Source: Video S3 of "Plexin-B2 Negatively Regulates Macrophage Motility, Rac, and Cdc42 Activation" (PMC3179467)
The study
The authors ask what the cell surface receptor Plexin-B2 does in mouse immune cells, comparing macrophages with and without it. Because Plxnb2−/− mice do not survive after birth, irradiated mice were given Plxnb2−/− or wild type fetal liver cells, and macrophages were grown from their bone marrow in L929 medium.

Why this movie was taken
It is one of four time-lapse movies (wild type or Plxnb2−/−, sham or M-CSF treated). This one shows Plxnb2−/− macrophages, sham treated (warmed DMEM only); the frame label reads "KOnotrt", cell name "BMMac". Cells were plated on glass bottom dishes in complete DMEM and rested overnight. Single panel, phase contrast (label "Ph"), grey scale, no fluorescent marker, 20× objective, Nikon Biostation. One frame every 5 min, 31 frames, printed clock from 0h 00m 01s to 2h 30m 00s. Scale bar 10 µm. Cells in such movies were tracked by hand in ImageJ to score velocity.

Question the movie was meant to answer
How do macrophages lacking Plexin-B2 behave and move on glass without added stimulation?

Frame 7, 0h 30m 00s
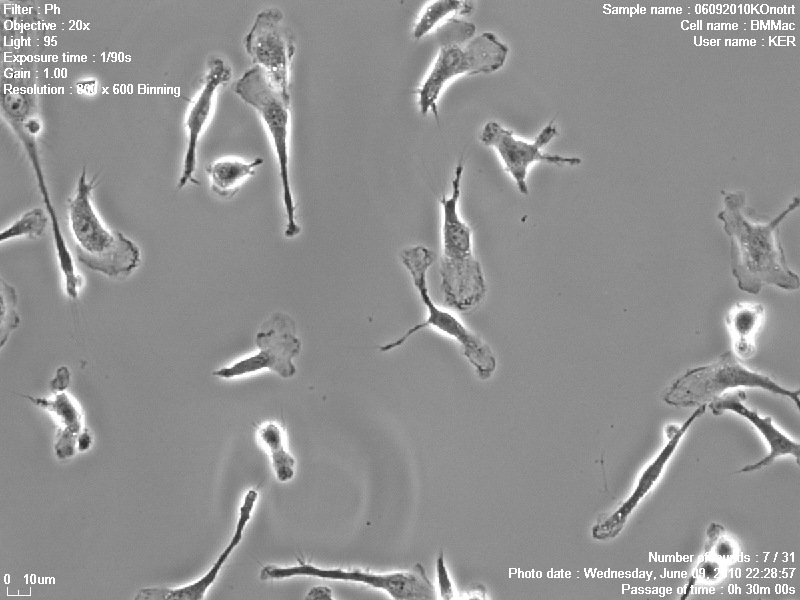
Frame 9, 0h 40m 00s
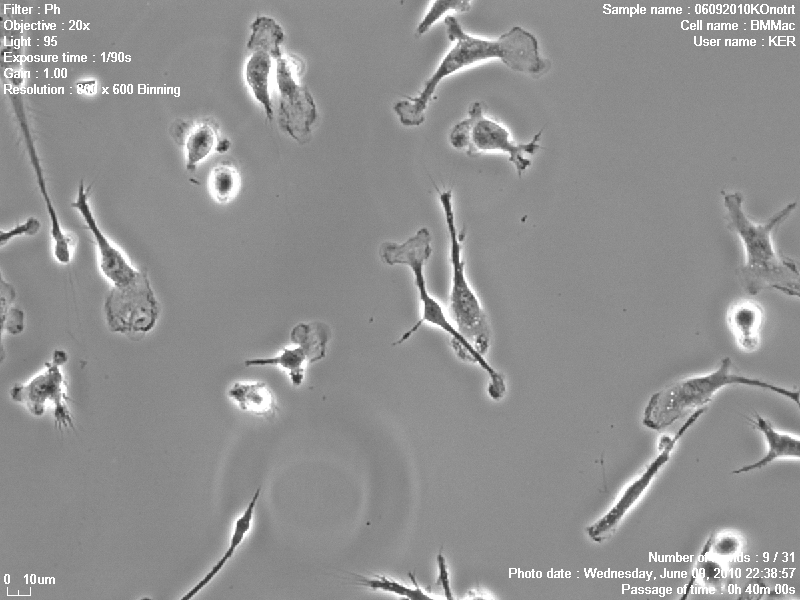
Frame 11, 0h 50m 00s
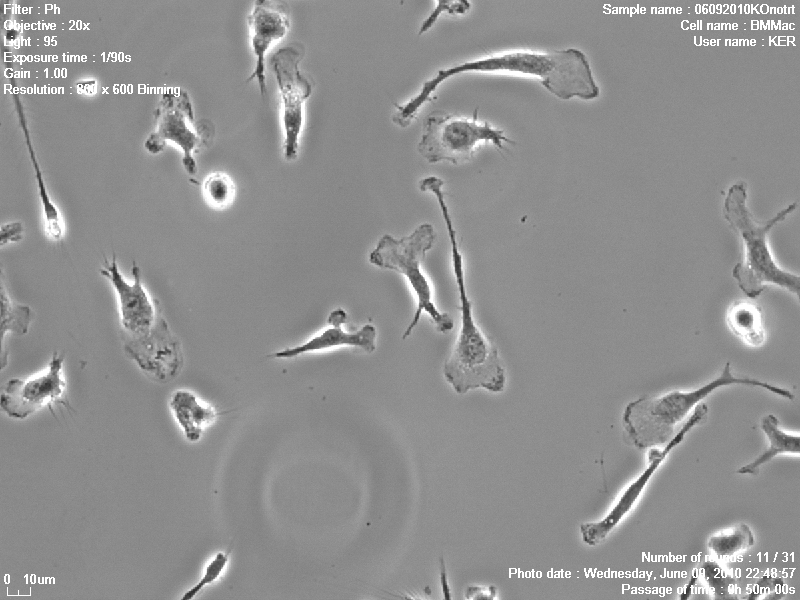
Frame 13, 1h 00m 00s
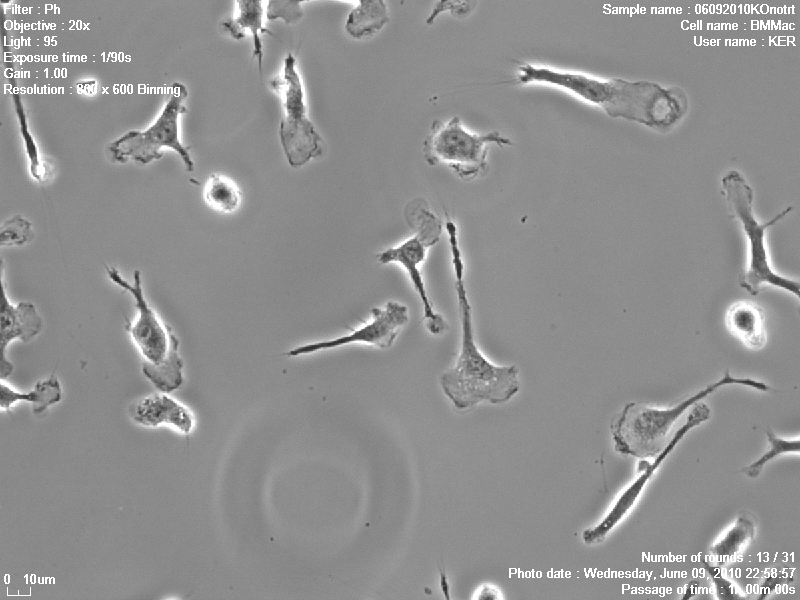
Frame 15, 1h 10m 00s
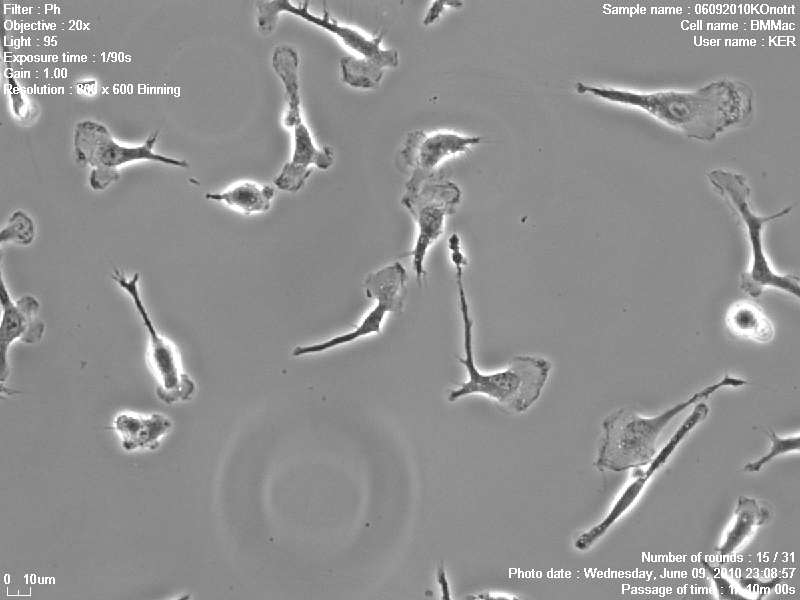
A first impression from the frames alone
Withdrawing tails uncover small dark remnants at old anchor points, which then stay fixed for about two hours. Seen: as the giant cell's tail tip pulls back between frames 5 and 6, a small phase-dense speck appears where the tip had been held, and it is still there in frame 31. A short dark rod likewise appears in frame 8 beneath the withdrawing tail of a cell in the upper-left cluster, at the former fork of that tail, and stays in place to the end. Established: migrating cells can tear off integrin-bearing membrane, or leave vesicles on retraction fibres, when rear adhesions outlast the membrane link. Inference: some of the abrupt releases in this movie may be membrane tearing rather than clean adhesion disassembly. Both sites lie under a cell from frame 1, so debris that was already on the glass, and perhaps gripped by the tail, remains a real alternative. Other fixed specks in the field show that debris is present.

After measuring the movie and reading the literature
Specks under retreating tails were already there
Two small dark marks that macrophage tails seemed to leave behind as they let go were both in place before the release, so they are most likely debris on the glass, although a different movie of the study shows one tail that does seem to break up and leave pieces.

Limits first. No membrane or integrin marker and no picture of the empty dish exists, so what the specks are made of cannot be tested. Neither site is seen bare before a cell covers it.

The first reader saw two dark specks come to light as macrophage tails withdrew, and asked whether the tails had torn. Both specks are real and fixed. Both, 2 of 2, were there before the release.

The rod is exposed by frame 4 beside the flank of its cell. The tail tip is some 20 pixels away in frame 6 and slides past it in frame 7. The Y looks like a deposit because the giant cell's tip sits just above it in frame 5 and is gone in frame 6. Yet in frames 1 and 2, with the tip much further down, its shape already shows on the shaft: r = 0.70 and 0.80, against none of 66 control positions in either frame. Frame 3 is weak and frames 4-5 cannot be judged by this test. In frame 5 a dark stem is visible just below the tip, where the Y's stem is in frame 6.

Of 25 testable tail-tip positions in this movie, one has a speck within 8 pixels, the rod itself, and none gains a new one. Positions were read by eye and several come from the same cell, so a low rate is not excluded. Random glass gives 34 of 1500.

Video S4 starts 21 minutes later and shows the same field. Rod, Y and four other specks have shifted together, so they are not camera dust. Particles also land on bare glass, and some vanish after cells pass.

One result goes against a blanket dismissal. In Video S2, wild type with M-CSF, a tail near (756,124) thins to a fibre, and from frame 27 beads and a clump lie along its line on glass that was bare in frame 1. Some debris lay close by, but this is probably a true remnant. It is one event in one of four movies, and of a known kind: migrasomes and broken retraction fibres stay where they form. It shows that the method can find remnants, and that they were not found here.

The passages and Figures 5-8 of the source paper report velocity, signalling, phagocytosis, F-actin, adhesion and wound closure, not remnants. The specks are best read as debris uncovered by moving cells; an older cell remnant, for the Y above all, remains possible. Nothing here bears on Plexin-B2.

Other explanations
(a) Torn off at tip release in S3: about 3%. For: the Y is just below the tip in frame 5, and the S2 event shows it is possible. Against: 2 of 2 specks were there earlier; 0 of 25 tip sites gains a speck. 0 of 25 does not exclude a low rate (upper 95% limit about 11% if sites were independent, which they are not). (b) Older cell remnant or migrasome, left before the movie: about 10% for the Y, less for the rod; cannot be excluded. (c) Camera or optics dust: excluded by the common shift in S4. (d) Debris gripped by the tail: not tested; the rod tip passes within 8 px in frame 7.

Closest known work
PMC5674152 (opened, passages): migrasomes grow on retraction fibre tips and crossings, are held in place by integrins, and stay when fibres break. Same: fixed spots in a cell's wake, best matched by the S2 event. Differs: labelled cells of other types; the S3 specks predate release. PMC11081009 (opened, passage): retraction fibres are left behind the trailing edge. PMC10397319 (abstract only): migrasomes at ends and branch points of retraction fibres. What is left as new: nothing for the S3 specks.

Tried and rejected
Phase correlation for drift returned zero (static overlay probably dominates). A check gave no output; its Y controls were rerun in a check, its rod test was not. The first tip count rejected dark specks because it used whole-patch variance; replaced by a check. My first draft said S2 shows no deposition: that was wrong, corrected after checks. Five of the S2 census's ten 'new after cover' sites were viewed: two belong to the remnant event, one is a false call at a cell edge, one arrives beside an older speck on open glass, one appears beside a cell. S4's one case looks like a particle moved about 9 px.

